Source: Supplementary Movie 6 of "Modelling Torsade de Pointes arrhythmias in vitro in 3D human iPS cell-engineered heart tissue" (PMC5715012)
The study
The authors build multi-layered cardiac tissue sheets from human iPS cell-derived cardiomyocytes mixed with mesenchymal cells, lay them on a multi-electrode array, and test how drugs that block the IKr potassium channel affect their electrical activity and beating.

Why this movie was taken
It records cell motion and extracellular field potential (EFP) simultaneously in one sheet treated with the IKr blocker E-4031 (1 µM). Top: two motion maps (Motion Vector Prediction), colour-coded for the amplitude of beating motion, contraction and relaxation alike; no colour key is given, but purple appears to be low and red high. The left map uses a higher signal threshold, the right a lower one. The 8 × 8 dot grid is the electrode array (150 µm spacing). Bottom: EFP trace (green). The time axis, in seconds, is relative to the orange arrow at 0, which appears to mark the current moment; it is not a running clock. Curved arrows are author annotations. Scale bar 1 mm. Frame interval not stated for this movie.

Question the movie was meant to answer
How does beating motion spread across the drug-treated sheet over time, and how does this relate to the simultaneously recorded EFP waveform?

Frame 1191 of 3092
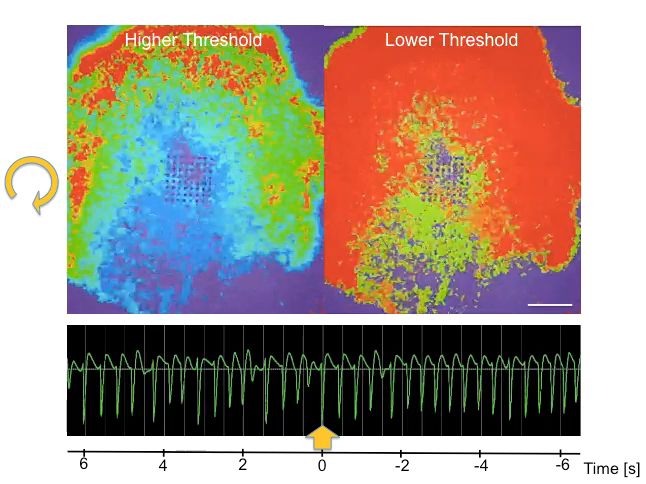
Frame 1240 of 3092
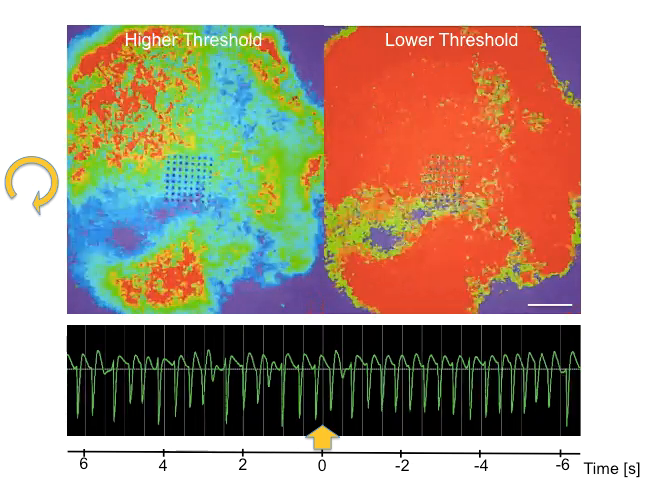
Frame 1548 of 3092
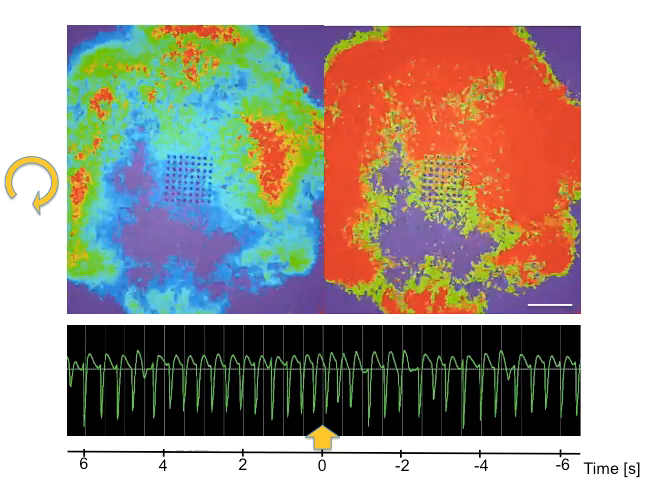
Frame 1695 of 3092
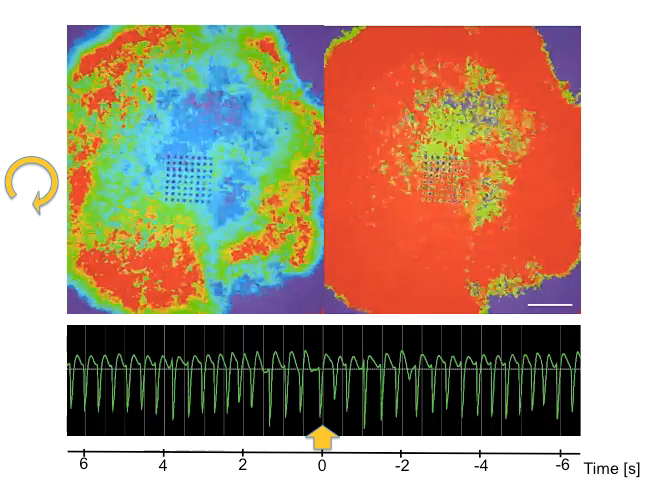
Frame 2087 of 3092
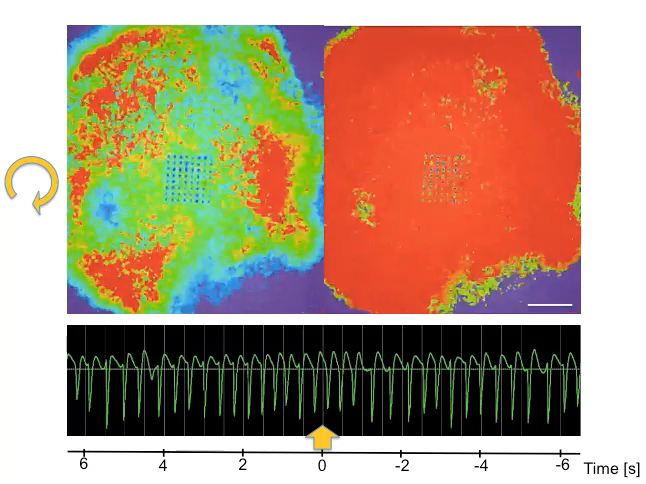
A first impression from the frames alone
The slow circling stalls when the EFP becomes even, and sometimes steps backward as evenness is lost. Frames and notes: near 23-26 s and 31-34 s the quiet region lingers left of or above the array while spikes are evenly spaced and similar in height. Around 1548-1695 a short counterclockwise step occurs as the spikes become uneven, before clockwise circling resumes. Inference: one wave may switch between a temporarily anchored state and a drifting state, so the same sheet would give monomorphic-like and polymorphic-like field potentials without a new source. Even spikes also occur during circling, so the link is not exclusive.

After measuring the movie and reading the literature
Wandering heart-wave core sometimes slows and reverses direction
In one drug-treated sheet of human heart cells, the quiet centre of a spinning wave mostly circles clockwise about once every three seconds but twice breaks off and appears to drift backwards, and the two most regular stretches of the electrical trace before 52 s overlap those breaks, although part of the backward drift has an uneven trace.

In this sheet a wave spins about 2.7 times a second and its quiet centre slowly travels round the electrode array. The first reader noticed that this travel stalls when the field potential becomes even and sometimes steps backwards as evenness is lost. The stall is real. The backward travel is longer, begins earlier, and is not tied to the loss of evenness.

What limits the claim comes first. This is one sheet with two breaks. No voltage map or tip tracking exists for it, reversal was not tested in a replicate, and frames between the kept ones were unavailable.

The maps carry a rhythm at 0.32 Hz whose phase winds once round the sheet, as expected of a circling centre. It collapses near 23 and 33 s. The trace is most regular then: beat-interval variation is about 0.09 at 22-26 and 31-35.5 s, against 0.15-0.27 in other epochs. The quiet zone circles clockwise at about 0.3-0.4 Hz for most of the movie. It then travels backwards at 22-26.7 s in 4 of 5 tracker settings, at 30.6-34.8 s in 3 of 5, and at 34.8-39 s in 5 of 5. So it slows and moves backwards instead of parking, and 'anchored' is not supported. The best-supported backward window, the third, has only a moderately even trace, and equally low variation occurs at 42-50 s with strong clockwise circling.

Across the movie, more clockwise or faster travel goes with less regular intervals (r 0.28-0.46), but the signals are slow, one setting gives p=0.07, and circling strength itself is marginal (p 0.04-0.19). In Movie 7 core speed again goes with irregular intervals (r=0.47), while spike height goes the opposite way. Movie 10 showed no relation but its core could not be tracked.

A Doppler-like account, in which a core circling the electrode in the wave's own direction delays arrivals, is plausible but unproven. It holds after 21.5 s (r about -0.6), fails over the whole movie (p 0.10-0.14), has too shallow a slope, and three of four phase-lock tests were not significant.

The paper, the only one I opened, already states the principle: stationary centre, regular trace; moving centre, twisting trace. It describes Movie 6 as moving clockwise, and I found no mention of reversals in the parts I read. This is a new instance of a known behaviour. Full-rate tip tracking would decide it.

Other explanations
1) Chance coincidence plus slow trend (about 0.2). For: only two breaks; EFP height variation declines over the recording independently of circling. Against: spacing CV is clearly lowest in exactly these two breaks.
2) Quiet zone is a poor proxy for the tip (about 0.2). For: it merges over the array near 25.8, 33.9 and 35.4 s, and direction depends on settings when it crosses the centre. Against: all five settings agree at 34.8-39 s.
3) Wagon-wheel artefact (about 0.1). For: motion has two peaks per beat, about 5.4 Hz, near the 5 Hz Nyquist of kept frames; aliased patterns can reverse. Against: 5.4 Hz aliases to about 4.6 Hz; a fourth-harmonic alias would wind four times but the slow mode winds once. Both thresholds come from the same recording and so do not test this independently.
4) Core position, not motion, sets spike height. Supported in Movie 7 at 35.5-44 s: near-stationary core over the array, ISI CV 0.066, height CV 0.32. It can hold together with the main explanation and limits it to spacing.
5) A new source or second wave: not tested, not excluded.

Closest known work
PMC5715012 (opened; the only paper I opened): same principle, anchored = monomorphic and meandering = polymorphic, with the distance-to-electrode mechanism, and episodic drift listed for Movie 7. Left as new: interruption and apparent reversal of clockwise circling in Movie 6, overlapping its most even EFP stretches.
Not opened, search abstracts only: PMC10363137 (simulated anchored versus meandering spirals); PMC4234245 (signal irregularity at rotor pivots, simulation); PMC3071724 (scroll waves in inhomogeneous human tissue model); PMC12687857 (pinning-unpinning-like transition, model). Switching between drift and pinning, and change of sense of meander loops, are recalled from spiral-wave theory and were not checked in print. My searches reached only titles and abstracts in PubMed Central, so absence there is weak evidence.

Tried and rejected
Uniform scrolling of the EFP gave smeared spikes; the panel steps every 0.5 s, so I restitched by detected jumps. First mask had a central hole, corrected in a check. Bandpass phase speed showed no relation and cannot show reversal well. Small-spike phase locking weak, R=0.40 and 0.32, p=0.10. Peripheral 2f frequency by epoch: peaks only 1.5-3.7 times median power and inconsistent, not usable. Movie 10 tracking sat in one low-signal corner and was discarded. All 40 calls were spent, so the missing tests (reversal in Movie 7, remaining supplementary figures) could not be added.

